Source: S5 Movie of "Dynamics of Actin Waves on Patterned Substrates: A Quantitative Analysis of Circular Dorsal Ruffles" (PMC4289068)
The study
The authors film cultured mouse fibroblasts to analyse circular dorsal ruffles (CDRs), actin-based structures that rise from the upper cell surface. They compare cells of natural, irregular shape with cells forced into discs on printed protein patches, and relate what they see to models of actin waves.

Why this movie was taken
It is part of the survey of CDRs on naturally shaped cells, and is an example of a small region available to the ruffles. The cells are most likely NIH 3T3 X2, a modified line used for long recordings because more of its cells form CDRs; the caption does not name the line. They are probably in ordinary medium with serum and no added growth factor. The image is a single grey phase contrast panel with no fluorescent marker; CDRs appear as dark lines or patches, as low phase contrast intensity matches high actin. The printed clock runs from 0 to 40 min, roughly 6 s per distinct frame (estimated). Scale bar 25 µm.

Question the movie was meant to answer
Where and when do CDRs form on this cell, and how do they behave over time?

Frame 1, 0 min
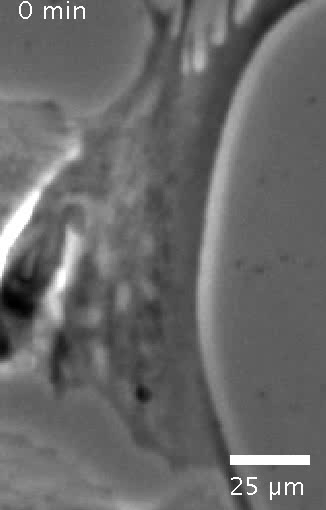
This fibroblast is stretched between distant attachments, and its long, smooth, inward-curving free edge is the shape expected of a contractile cortex, probably lined by actin bundles, pulling between fixed adhesions. The dark, bright-haloed mass to one side is probably the thick cell body, though an overlapping neighbour could look similar. The thin, mottled sheet between it and the free edge, probably containing organelles, is the surface open to ruffles, a strip only some tens of micrometres wide.

In fibroblasts generally, CDRs arise when signalling through PI3K and Rac drives Arp2/3 to build branched actin beneath the dorsal membrane, pushing it up into a wall. The wall travels because actin assembles at its front and is dismantled behind, and models treat it as a wave in an excitable or bistable medium. Growth factors usually trigger CDRs; here they would have to arise without an added pulse. The movie tests where such waves start, and how they travel and end, when thick regions and cell edges leave them little room.

At 0 min no closed dark ring or long dark front crosses the sheet, so it appears to be largely at rest. A small dark arch beside the thick region might be a young ruffle or a fixed fold; only its later movement can tell. The compact dark spot near the lower margin is more likely a vesicle or particle than an actin wall.

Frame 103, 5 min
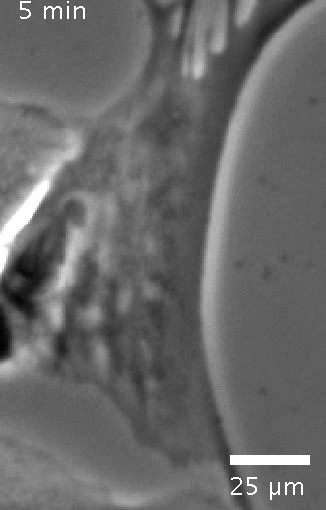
The fibroblast has raised and nearly cleared its first CDR with no added growth-factor pulse, showing the dorsal surface can fire on its own. It formed in the upper neck of the sheet, between the two inward-curving edges. At about 0.5 min a dark patch only about 5 µm wide marked the start, toward the cell body; seconds later it was a patchy ring about 14 µm wide, and within the next minute a dense, sharply bounded disc about 22 µm across, darkest on the side facing the main sheet. By 3 min the dark area had shrunk to an uneven core, and by 5 min only a faint smudge remained.

A local start, fast spread and slower clearing fit self-amplifying branched assembly followed by inhibition and disassembly; one event cannot separate excitable from bistable actin. The margin drew inward rather than sweeping down the sheet, perhaps as a closing cup; macropinosome formation isn't visible.

The small arch stayed put, so it is not a travelling ruffle. The dark spot glided about 0.4 µm/s toward the thick region and vanished, consistent with a vesicle or drifting particle.

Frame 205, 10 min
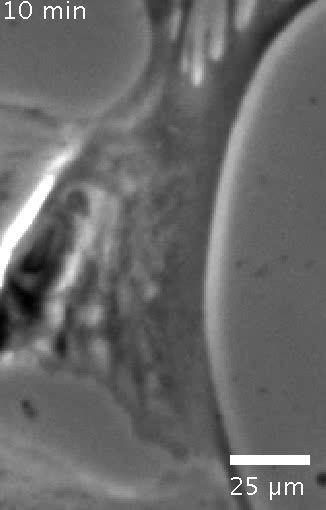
The fibroblast has fired a second CDR in the same upper neck and cleared it, so this patch is a repeating site. Within a minute of the 5 min smudge, a patchy, closed ring about 22 µm wide appeared. By the 6 min clock reading it was a sharp, haloed disc about 24 µm across, much the same size as the first at its widest. The half toward the main sheet and cell body was dense, while the half toward the free edge had already lightened. At 7 min a core about 15 µm wide remained; it faded by 8 to 9 min and was almost gone at 10 min.

The repeat after roughly 5 min suggests an excitable cortex that must recover before branched actin can amplify again, probably as inhibition fades and Arp2/3 and actin monomers become available. A lasting local trigger could add to this. The lower sheet stayed quiet again, so the wave is confined to the neck.

Small bright grains lie in the fading core. They could be macropinosomes, but existing granules look similar.

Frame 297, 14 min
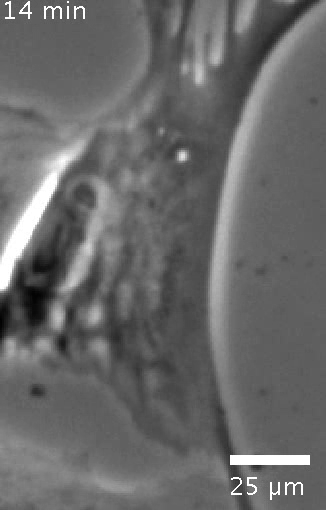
The fibroblast has fired a third CDR in the same upper neck, and this one probably ended by taking up fluid. The site darkened faintly near 11 min. Within the same clock minute it became a closed ring about 24 µm across, with a paler interior and its densest wall toward the main sheet. By 12 min the free-edge half had cleared, leaving a dense core about 14 µm wide toward the cell body.

A small bright grain appeared inside that core at 13 min and became a compact spot about 4 µm across, which remains at 14 min as the surrounding actin disappears. Fluid-filled vesicles can look bright in phase contrast, so this is probably a macropinosome sealed as the actin cup closed. This strengthens the closing-cup reading, though the sealing itself isn't resolved.

The three discs are about 5 min apart, fitting a steady fire-and-recover cycle. The lower sheet again stayed quiet.

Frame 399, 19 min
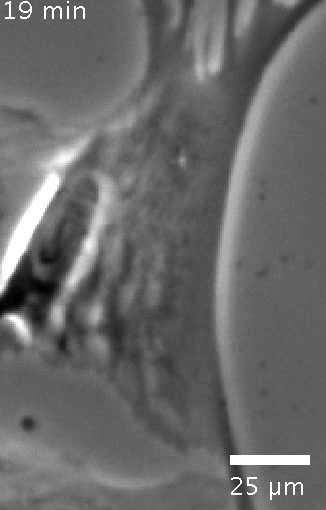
The fibroblast has fired and nearly cleared a fourth CDR in the same upper neck after resting until late in the 16 min reading, when a faint patch darkened just above the bright grain, toward the cell body. By 17 min an uneven ring about 24 µm wide stood there, paler toward the upper attachments. By 18 min the actin had gathered into a dense core, darkest toward the main sheet; it faded by the 19 min reading and was almost gone less than a minute later. The gap since the third is 5 to 6 min, supporting an excitable patch that must recover before firing again.

The bright grain held its size through the quiet phase, then ended smaller and dimmer even after the actin cleared, so overlying actin alone can't explain the loss. If it is a macropinosome, it is probably losing fluid and condensing, as macrophage macropinosomes do by exporting ions (PMC9203271), though a focus shift could contribute. No new one is evident.

A bright-rimmed edge opened below the thick region by 17 min, probably where the cell body is pulling away from its outer side.

A dark spot like the earlier one crossed the cell's free edge and lower tip, favouring a drifting particle over a vesicle.

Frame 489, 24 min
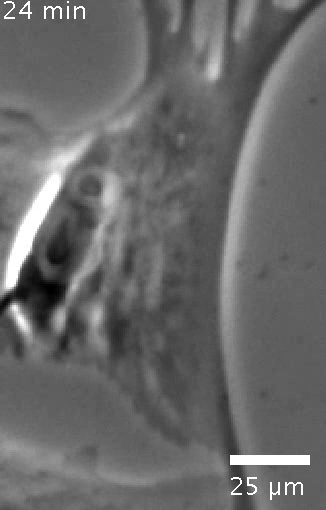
The fibroblast has fired a fifth CDR in the same upper neck, from a well-defined start. At 21 min a dark patch about 7 µm wide stood below the upper attachments. Within about 45 s it became a mottled, roughly circular ruffle about 22 µm wide, so actin assembly probably spread outward from a local seed by self-amplification. Later in the 22 min reading the actin was densest toward the cell body and main sheet; by 23 min a core about 15 µm wide remained, and by 24 min only a smudge. The gap from the fourth is again about 5 min, supporting a steady recovery time.

Before it fired, the shrunken bright grain stretched, and by about 20 min two small grains sat roughly 4 to 5 µm apart. If it is a macropinosome it may be dividing, though a neighbouring grain coming into view would look similar. No large new one marks fluid uptake this time.

In the thick region, the arch has rounded into a nearly closed loop and its bright ridge has thinned and kinked. The outer lower corner has drawn to a point on a dark strand, probably a retraction fibre. This surface remodels slowly, unlike the CDRs, perhaps through changes in cortical tension or thickness.

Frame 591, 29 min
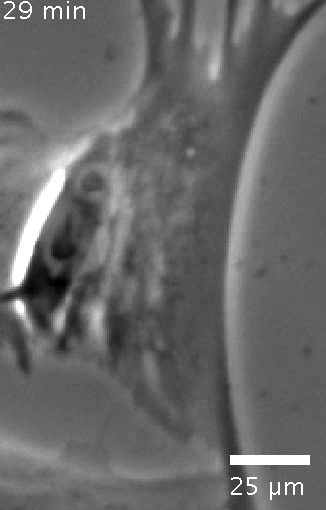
The fibroblast has fired and nearly cleared a sixth CDR in the same upper neck, about 5 min after the fifth, so the patch still recovers on schedule. After a quiet 25 min, actin appeared near 26 min as a ragged patch about 10 µm wide, again below the upper attachments. In under a minute it became a sharp, haloed ruffle about 22 by 27 µm, densest toward the main sheet. Within the next minute it contracted to a dark core about 12 µm wide, offset toward that sheet.

The last two seeds lie within about 3 µm of each other, which strengthens the idea of self-amplifying assembly from a local start. It does not yet show a fixed trigger, because earlier ruffles began in other parts of the neck. Growth takes only about a minute; clearing takes two or more, and the neck then rests for one to two minutes.

At 28 min a bright grain about 3 µm wide sat in the fading core, and it persists. It could be a new macropinosome, but similar grains were already nearby.

The cell body and free edge shifted together by nearly 2 µm toward the open side while outside debris stayed put, probably a slow rebalancing of tension.

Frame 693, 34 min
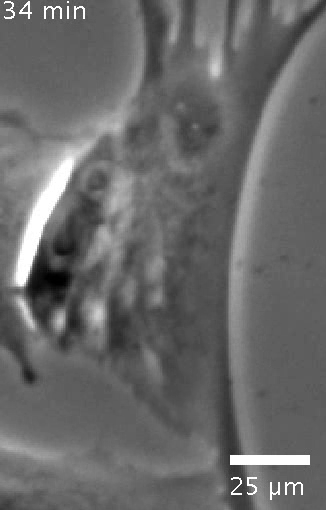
The fibroblast has fired a seventh CDR in the same upper neck, 5 to 6 min after the sixth, so the recovery time still holds without an added pulse. This one hesitated: a small dark patch appeared in mid-neck about halfway through the 31 min reading and was still only about 10 µm wide a minute later. It then spread within about half a minute, first toward the upper attachments, into a disc about 18 by 20 µm. Assembly probably had to pass a threshold before it could run away.

From 33 min the densest actin swept sideways across the ruffle, from the flank facing the cell body to the flank facing the free edge, covering about 11 µm at roughly 0.15 µm/s while the side near the attachments paled. This resembles a wave turning within the ruffle, with disassembly behind it, rather than simple closure. Motile actin clusters in CDR fronts move at a similar 0.18 µm/s (PMC5481797). At 34 min only a faint patch remains.

The bright grain outlasted the quiet phase, favouring a lasting vesicle. Two small grains now lie in the fading patch, but neither is clearly new.

The cell body and free edge both moved about 1 to 1.5 µm toward the open side, so the cell is still creeping that way as a unit.

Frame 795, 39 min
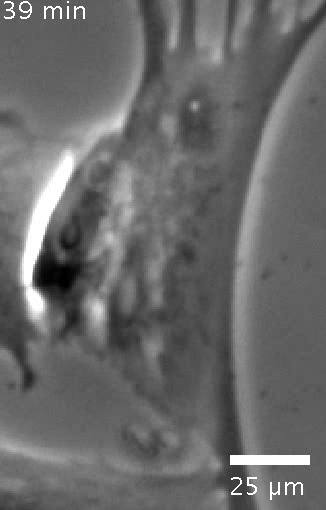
The fibroblast has fired an eighth CDR in the same upper neck, 5 to 6 min after the seventh, so the patch is still recovering on time as the recording nears its end. The neck stayed quiet through 35 and 36 min. During the 37 min reading actin came up as faint fragments toward the free edge, without a compact seed; they joined into a patchy ring about 17 µm wide and then, in under a minute, a nearly circular, haloed disc about 24 µm wide. By 38 min actin had condensed into a core about 16 µm wide, offset toward the main sheet, and by 39 min only a smudge remained.

The bright grain there predates this ruffle, so it isn't new uptake by it. Two small grains drew together in the quiet neck near 36 min and became one brighter spot, as fusing vesicles would, though simple clustering could look the same.

Beyond the lower tip, a ragged patch about 18 µm wide came in from the open side and moved as one body at well over 1 µm/s, so it is drifting material rather than a ruffle.

The thick region's lower corner has rounded and drawn in by 2 to 3 µm, and the dark strand that tethered it faded by about 37 min, suggesting a retraction fibre letting go.

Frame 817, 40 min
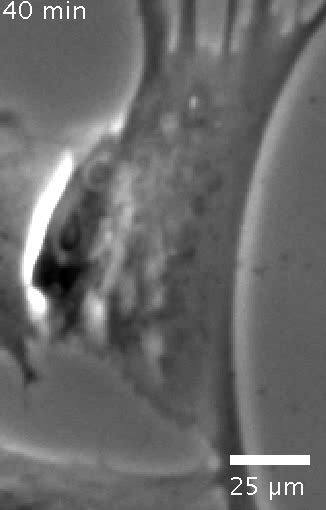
The fibroblast's upper neck has returned to rest: the last actin smudge of the eighth CDR has dispersed and no new ruffle has started. With a cycle of about 5 min, this quiet is expected, as the cortex is probably still refractory while inhibition fades. The bright grain persists slightly dimmer, fitting a lasting vesicle, though its contents remain unproven.

The ragged material has drifted across the open area below the cell at roughly 1 to 2 µm/s and left, while the cell body and its edges barely moved.

Over 40 min, then, all eight clear CDRs arose in the neck. Most expanded within about a minute, from starting points that differed from one ruffle to the next, then condensed, usually toward the main sheet, and cleared over the next few minutes. That regularity, without an added pulse, favours local self-amplification followed by a recovery period. The ruffling site also kept about 20 µm behind the free edge as that edge advanced, so it belongs to the cell's moving neck rather than to a spot on the substrate. Why only the neck fires remains open: a local trigger, nearby adhesions or limited thin surface could each contribute.

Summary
This fibroblast keeps one recurrent ruffling site. It is stretched between distant attachments, and only the neck below the upper attachments, beside the cell body, makes clear CDRs. With no added growth factor that we know of, the neck fired eight times, starting at about 0.5, 5.6, 11, 16.6, 21, 26, 31.5 and 37 min, a mean cycle of just over 5 min with gaps of 4.5 to 6 min. Each CDR reached roughly 20–27 µm across, usually in about a minute, condensed to a dense core, and had mostly dispersed within the next two or three minutes. The neck then rested for one to two minutes before firing again and was quiet at 40 min. The likely mechanism, from other work, is self-amplifying branched actin on the dorsal membrane, followed by inhibition, disassembly and recovery; work on related cells models CDRs as fronts in a bistable medium (PMC5481797), and this movie cannot separate that from an excitable one. Meanwhile the free edge crept roughly 11 µm toward the open side, past fixed debris, the thick region drew in behind it, and the ruffling site moved with the neck.

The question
The movie answers where and when clearly: all eight clear CDRs formed in the upper neck, about every 5 min, while the lower sheet stayed quiet. It answers how they behave partly. Small starts are visible at 0.5, 21, 26 and 31.5 min and more diffuse ones before the second, third, fourth and eighth, and they fall in different parts of the neck. Dense discs or rings follow at 1, 6, 11, 17, 22, 27, 33 and 38 min. Actin then usually condensed toward the main sheet; in the seventh the dense part swept across to the free-edge side. The CDRs closed in place or travelled only a short way, with no long-range wave, and their margins stopped short of the free edge. In other cells CDRs usually reverse 5–10 µm from the edge (PMC5481797), so limited space could set their size. Why only the neck fires, and whether limited space sets the rhythm, one unlabelled cell cannot show.

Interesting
1. Ruffles start in varied places but condense on the same side. The fourth to sixth began toward the upper attachments, the first toward the cell body, the second and eighth toward the free edge, the third toward the sheet, and the seventh in mid-neck. Yet at its darkest every core lay about 2 to 4 µm toward the main sheet from the disc's centre. A fixed trigger point is therefore unlikely, while thickness, tension or actin supply on the sheet side could set where actin lasts longest. Imaging LifeAct with paxillin and a PI3K-lipid reporter, on patterned substrates, would test it.

2. A bright grain appeared inside the third CDR at 13 min, dimmed from about 17 min and near 20 min became two small grains. It is probably a macropinosome that shrank and perhaps divided; another cell filmed in this study shows a similar spot emerging from a ruffle, and fluid-filled vesicles follow CDR closure in other mouse fibroblasts (PMC5902610). A grain seen at 28 min is less certain, and the bright one at 37 min came from two small grains joining, not from a ruffle. Only some CDRs here may end in uptake. Fluorescent dextran in the medium, with a dorsal membrane label, would show which vesicles seal.

3. The rhythm held while the whole neck moved. The disc centres shifted about 11 µm toward the open side and stayed roughly 20 µm behind the free edge, so the site is carried by the cell rather than fixed to the substrate. The pacemaker may be tied to local cortex or to the neck's shape, but this is only a guess. In other fibroblasts, CDRs recurring at one location did so about every 20 min (PMC5902610), so the 5 min cycle is not universal. Osmotic shocks or partial myosin inhibition, with the CDR interval measured before and after, would test whether tension sets the timing.

